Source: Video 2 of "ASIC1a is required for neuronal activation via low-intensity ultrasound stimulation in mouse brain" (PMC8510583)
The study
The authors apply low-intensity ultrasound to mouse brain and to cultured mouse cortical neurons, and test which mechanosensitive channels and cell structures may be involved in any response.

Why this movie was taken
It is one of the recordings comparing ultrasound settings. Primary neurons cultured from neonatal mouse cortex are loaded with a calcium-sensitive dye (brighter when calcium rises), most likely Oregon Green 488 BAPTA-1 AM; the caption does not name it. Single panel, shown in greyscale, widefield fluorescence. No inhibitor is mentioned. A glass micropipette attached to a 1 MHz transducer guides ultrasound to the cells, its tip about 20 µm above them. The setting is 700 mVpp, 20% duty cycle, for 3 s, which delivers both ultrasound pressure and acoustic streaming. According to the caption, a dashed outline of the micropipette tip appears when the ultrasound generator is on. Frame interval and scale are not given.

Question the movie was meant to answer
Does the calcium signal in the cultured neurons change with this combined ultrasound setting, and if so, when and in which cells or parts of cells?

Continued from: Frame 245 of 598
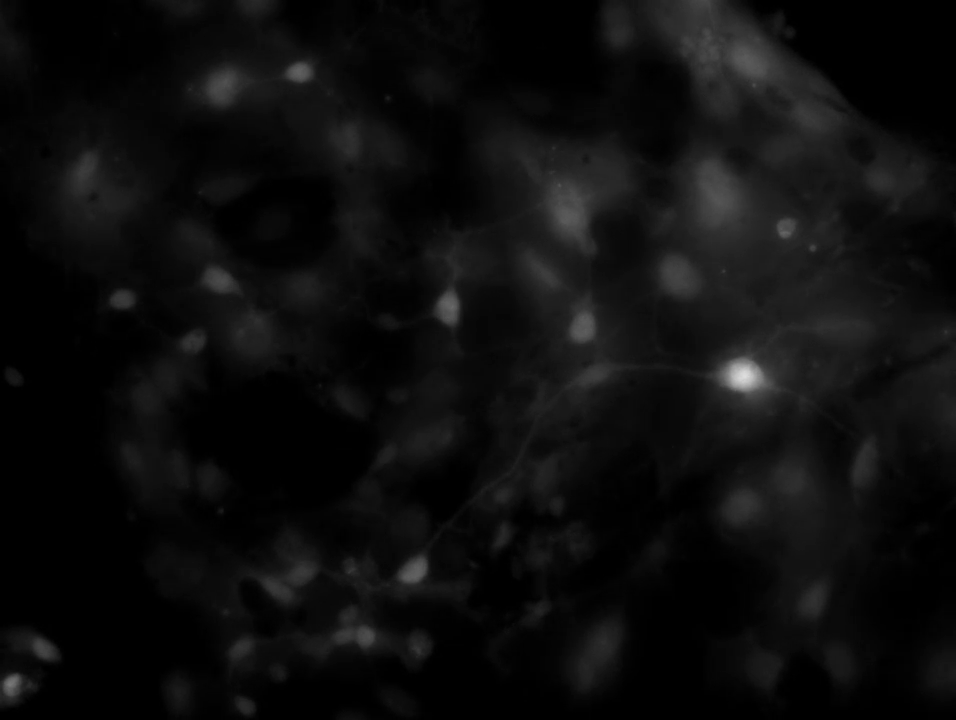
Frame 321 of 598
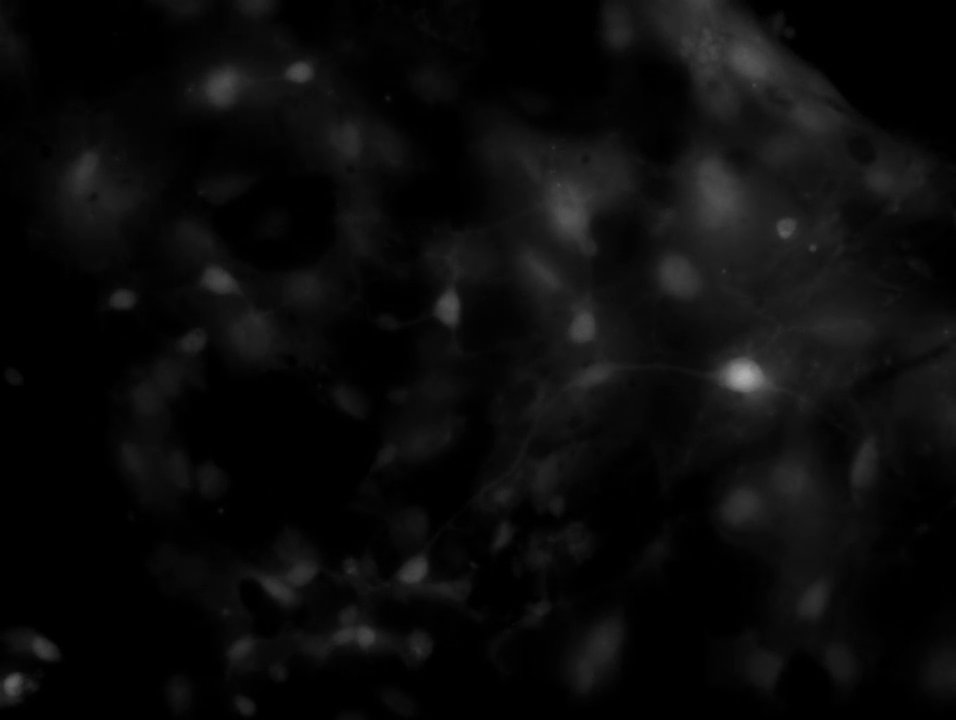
The first responding neuron keeps extruding and sequestering calcium, but its soma is still well above its neighbours about 24 s after the outline vanished, at the earlier estimate of 8 frames per second. It dims smoothly through frame 321 with no renewed jump, so strong repeated bursting is unlikely. Mitochondrial release, slow extrusion from a large soma or a small residual influx could all sustain this tail. Its process toward the spindle-shaped neighbour stays traceable and fades no faster than the soma, so at this stage the two compartments seem to share one slow removal, perhaps set by a common residual depolarisation or influx.

The far neuron loses about a third of its brightness, and the adjoining stretch of process fades with it, which modestly favours that stretch belonging to the far cell. The two middle arrowed neurons lose about a fifth, well beyond the 5 to 8% fade of the broad, possibly glial cells, so they are recovering too. No further cell activates, and the response is subsiding without visible network reverberation.

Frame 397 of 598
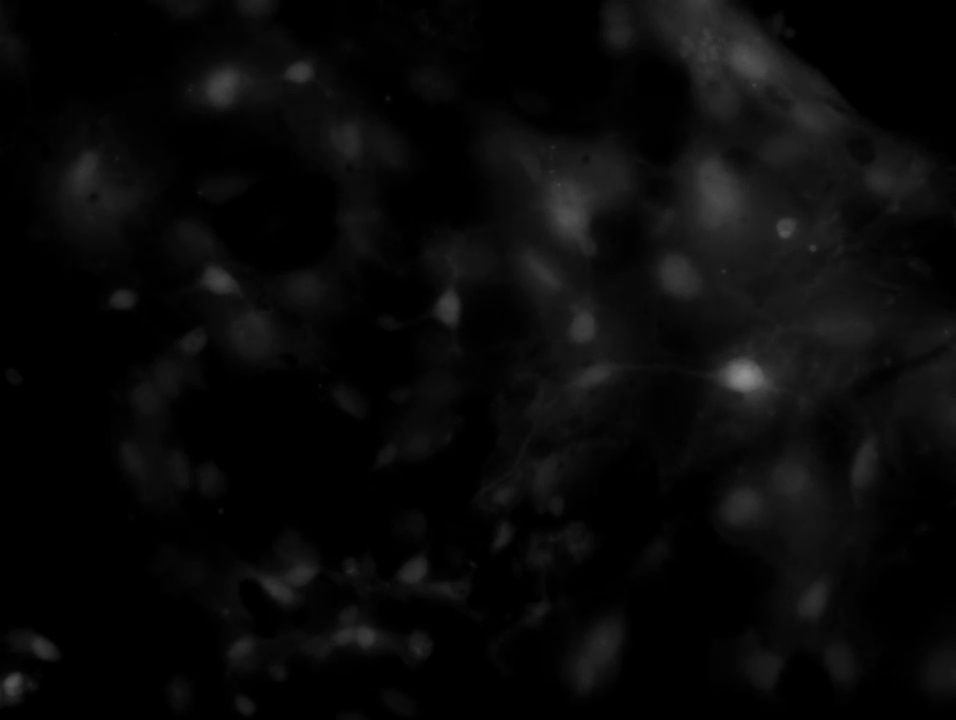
The first responding neuron is still clearing calcium about 33 s after the outline vanished, at the earlier estimate of 8 frames per second. Its soma dims smoothly to frame 397 and remains the brightest cell, with no renewed rise. The excess over its resting level is now about half what it was at frame 245. Slow mitochondrial release or a small remaining influx would fit this long tail, although without a return to baseline a lasting shift in resting calcium cannot be excluded.

The far neuron recovers at a similar pace: its soma has also lost about half its excess since 245, and looks nearly recovered mainly because it started from a lower peak. The process running up from it fades almost out of view by about frame 359, while the first responder's own proximal process is still faintly traceable at 397. The two middle arrowed neurons dim by nearly a fifth, more than the 7% or so lost by the broad, possibly glial cells, so their calcium is falling too. Similar proportional decay in cells with such different loads suggests that they clear calcium by similar means. No other cell activates, and cells keep their positions.

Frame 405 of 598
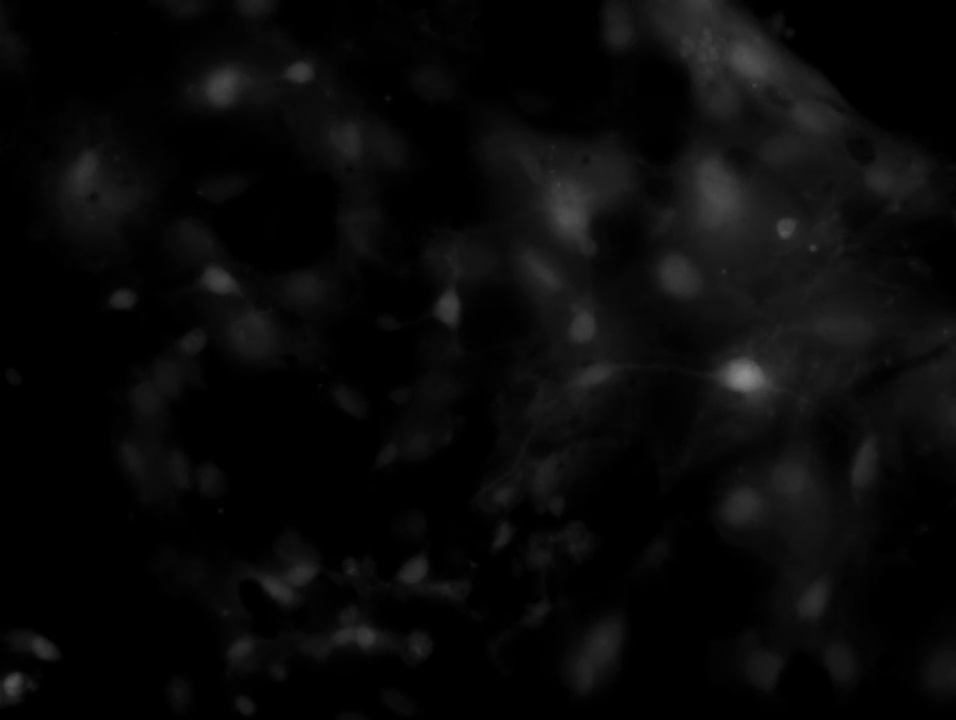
The system did not visibly change over these eight frames, about 1 s at the earlier estimate of 8 frames per second. The first responding neuron still holds raised calcium about 34 s after the outline vanished, and its soma shows no loss or gain larger than the flicker between neighbouring frames. Any clearance is therefore now too slow to see in a second, as expected late in a decay, when less free calcium drives the pumps and mitochondria may still be returning what they took up. A small steady influx would look the same.

The soma shows no abrupt rise, which argues against a strong new burst, though single spikes could be missed. Its process toward the neighbouring spindle-shaped cell stays faintly traceable, and that neighbour does not brighten. The other arrowed neurons and the broad, possibly glial cells are also steady, so the lingering calcium load is not visibly recruiting other cells.

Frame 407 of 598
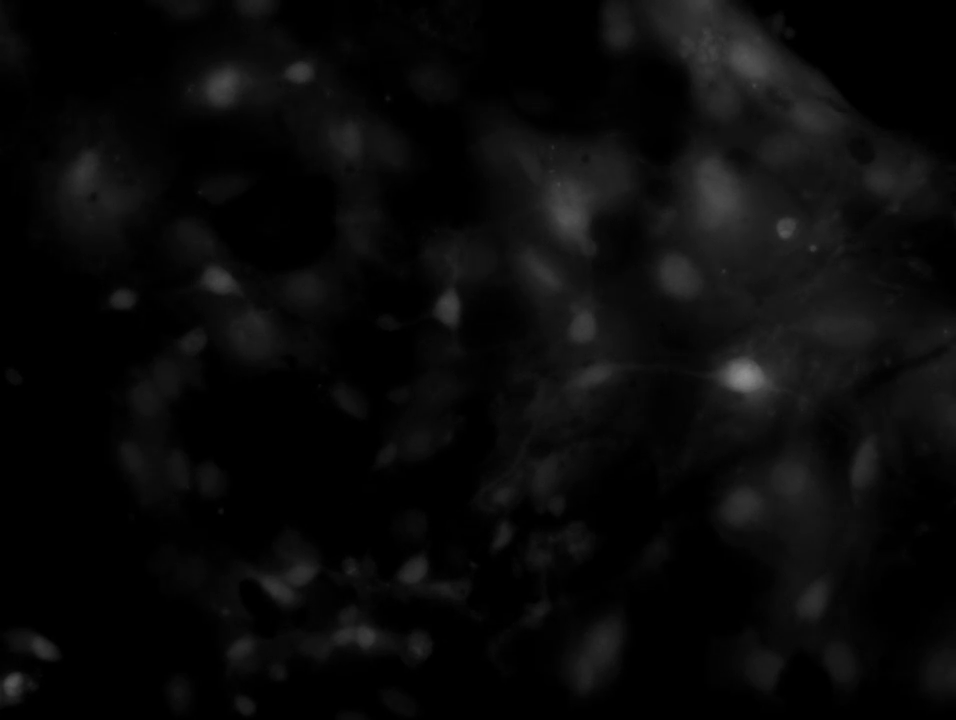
The system did not visibly change over these two frames, about a quarter of a second at the earlier estimate of 8 frames per second. The first responding neuron still holds raised calcium. It brightens by about 1% between frames 405 and 407, but the broad, possibly glial cells and a small inert-looking body lift by as much or more, so this is a shared flicker in illumination or camera output rather than calcium entry.

This interval is too short to measure the slow late clearance, so it cannot separate slow mitochondrial release from a small remaining influx. It can only exclude an abrupt, strong calcium entry just now: a burst of firing would be expected to lift the soma relative to its neighbours within a frame or two, because channels load calcium much faster than pumps and exchangers remove it. No cell does so, and no new response has begun.

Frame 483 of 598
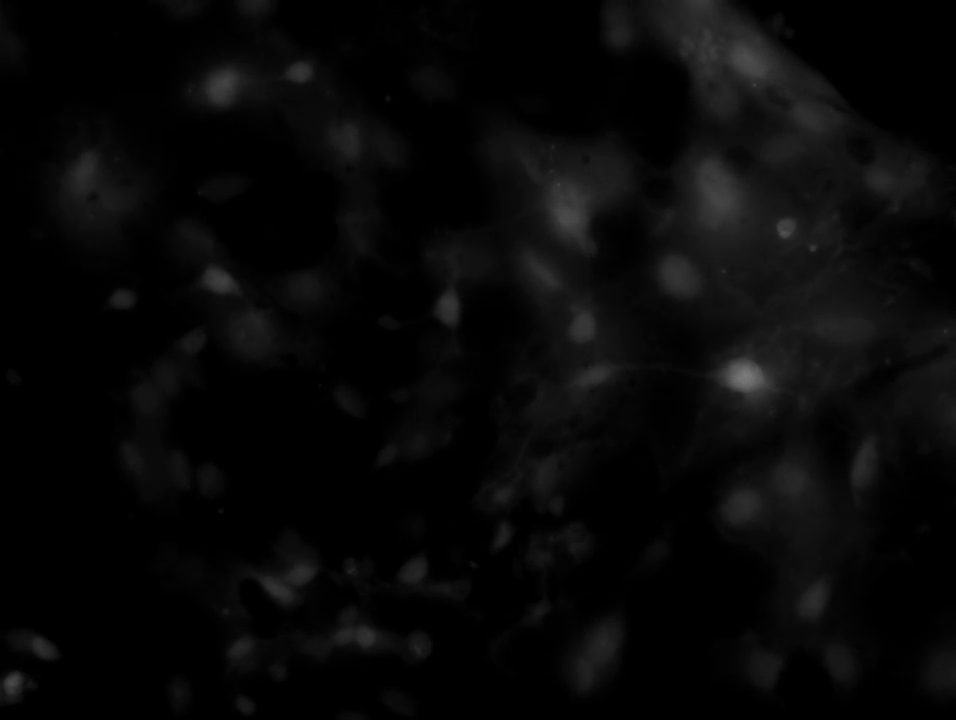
The first responding neuron is still lowering its calcium, about 44 s after the outline vanished at the earlier estimate of 8 frames per second. Its soma dims by about 14% over these roughly 10 s, a loss too slow to see within one second. The broad, possibly glial cells fade by about 6 to 9%, so bleaching or fading glow probably accounts for part of it, and removal of calcium for the rest. Because the signal is still falling, entry and removal have not yet settled into a new steady state, although a small remaining influx or mitochondrial release could be slowing recovery.

The first responder is not alone in this. The far neuron loses about a fifth of its signal and the left middle and uppermost arrowed somata about 15%, so they too are still clearing. The right middle soma now fades no faster than the broad cells, so its recovery may be nearly complete.

The first soma still outshines every other cell, and its process toward the spindle-shaped neighbour remains faintly traceable. No cell shows a separate rise, so the culture has not entered visible recurrent activity, and the cells keep their shape and attachment long after the streaming.

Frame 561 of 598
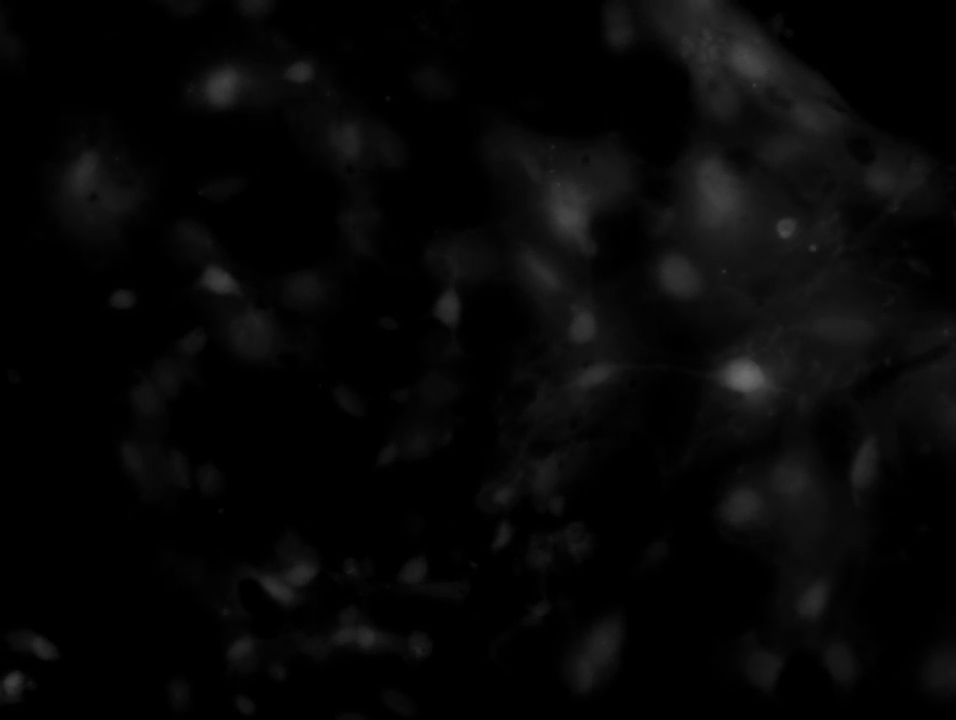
The first responding neuron is still slowly shedding calcium about 54 s after the outline vanished, at the earlier estimate of 8 frames per second. Its soma dims by about 10% to frame 561, only a little more than the 6 to 8% lost by most broad, possibly glial cells, so much of the fade is probably bleaching and true clearance is now small. No step reverses into a rise in this cell alone, so nothing suggests a second round of strong firing or store release.

The soma remains the brightest cell, and its process toward the spindle-shaped neighbour is fainter but traceable. A rise within seconds and a fall lasting about a minute fit a large load returned gradually by mitochondria, or pumps working against a small persistent influx; the movie cannot separate these. With so little recording left, full recovery will probably not be seen.

The elevation is not confined to this cell. The far neuron and the left middle and uppermost arrowed somata also stay above their resting brightness and are still dimming by about 14 to 20%, while the right middle soma and the spindle-shaped neighbour fade like the broad cells.

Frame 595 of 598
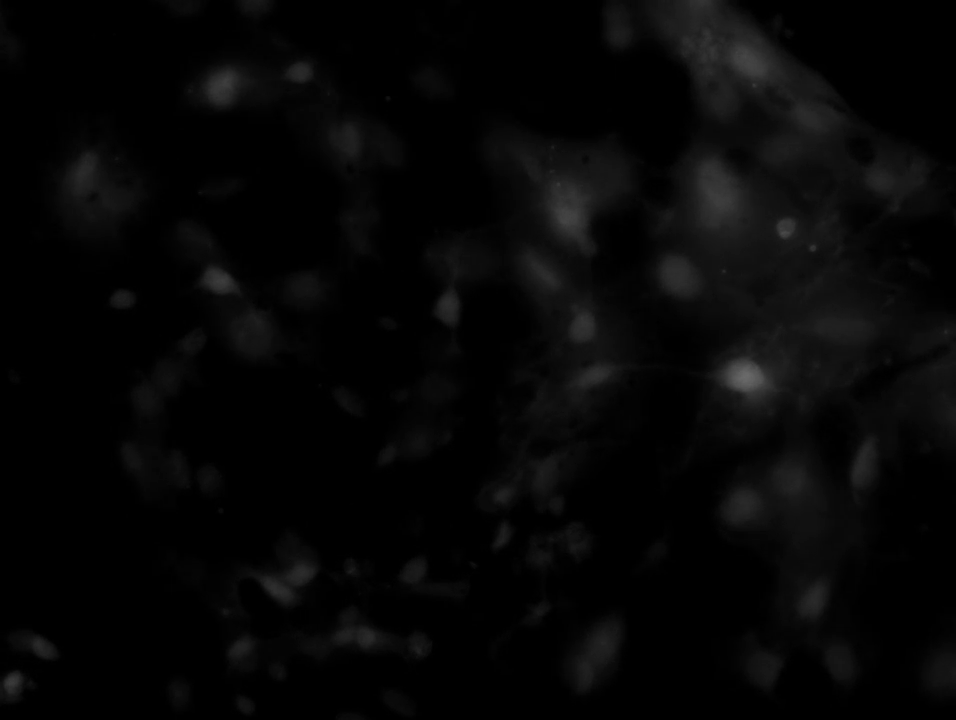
The system barely changed over these 34 frames, about 4 s at the earlier estimate of 8 frames per second. The first responding neuron's soma fades by about 4%, the same fraction as the broad, possibly glial cells, so bleaching alone could account for it and any further clearance is too slow to see here. Its process toward the spindle-shaped neighbour is only just traceable, and no other cell brightens.

About 58 s after the outline vanished, this soma is still the brightest cell and more than half again as bright as before stimulation, although the broad cells have lost about a fifth of their own signal. The left middle arrowed soma and the far neuron also remain above rest. The recording therefore ends with recovery incomplete. Slow mitochondrial release, a small persistent influx or a lasting shift in resting calcium all remain possible. The cell keeps its shape and dye, so it shows no sign of gross rupture or death.

Overall, calcium rose strongly in one neuron around ultrasound onset, and more weakly or later in several others. This single recording, without an inhibitor, cannot identify the channel or separate pressure from streaming.

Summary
These cortical neurons hold resting calcium low with pumps and exchangers, so brief entry or store release shows as a bright dye signal. Taking the outline's duration as 3 s gives about 8 frames per second; the true rate could be somewhat higher, so times are estimates. For about 12 s the culture was quiet, apart from a field-wide brightness step near frame 22 that inert bodies shared. By frame 102, just before the outline was drawn, streaming had stripped away loose bodies and one neuron had begun to brighten. Its process was nearly at full brightness by 105, while its soma climbed until it clipped. Other arrowed neurons, a neuron at the far end of the long process and a soma in the row below filled more slowly. They kept gaining after the outline vanished by 129 (about 16 s), peaking between about frames 142 and 187. All then cleared calcium over most of a minute. The first and far neurons each lost about half their excess between 245 and 397, and the first responder's process faded no faster than its soma. At 595 the first responder, the left middle arrowed soma and the far neuron were still above rest.

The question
Yes, calcium rises in several neurons around ultrasound onset. Frames 1 to 100 give a quiet baseline. Frames 102 to 115 show the first responder brightening in soma and processes, with the other neurons joining; frames 129 to 187 show these still filling. Soma and process start in the same image, so which leads is not resolved, though the process levels off sooner. The broad, possibly glial cells lift modestly together with an inert-looking body, so this may be glow rather than calcium. In the companion recording at a pressure-dominated setting, no cell shows a comparable rise, which points toward streaming, although voltage and duty cycle also differ. One trial here without a sham or flow-only control cannot rule out coincidence, separate pressure from streaming or identify a channel. Other work with this method implicates ASIC1a and the cytoskeleton (PMC10988671); this movie does not test either.

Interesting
1. The strongest responder lies well ahead of the tip, while nearer cells respond less. Neurite geometry, attachment or channel content may set sensitivity, though the ultrasound field may also be uneven. I am confident of the pattern, not the cause. Test by mapping flow and pressure, moving the pipette around the same neuron, then staining for candidate channels.

2. The later neurons begin to rise within about a second of the first but peak in sequence (about frames 142, 160, 173 and 182), roughly by distance from the first responder rather than from the tip. Synaptic drive or slow store release could delay them. Alternatively each cell may build up calcium by itself: in other cultured cortical neurons, ultrasound responses persisted with glutamate receptors blocked (PMC8789820). The timing is clear; its cause is a guess. Test with glutamate-receptor blockers or tetrodotoxin, and separately with store depletion.

3. A soma above the tip is pushed away by a good part of its width at 105, comes about halfway back by 110 and springs back further between 119 and 122, before the outline disappears. This suggests that the attached layer yields and recoils elastically, and that flow eased before the outline ended. I am moderately sure, as focus may contribute. That soma brightens only modestly, so large strain alone does not predict a strong response. Test with membrane-labelled cells and beads, comparing strain with calcium after cytoskeletal disruption.

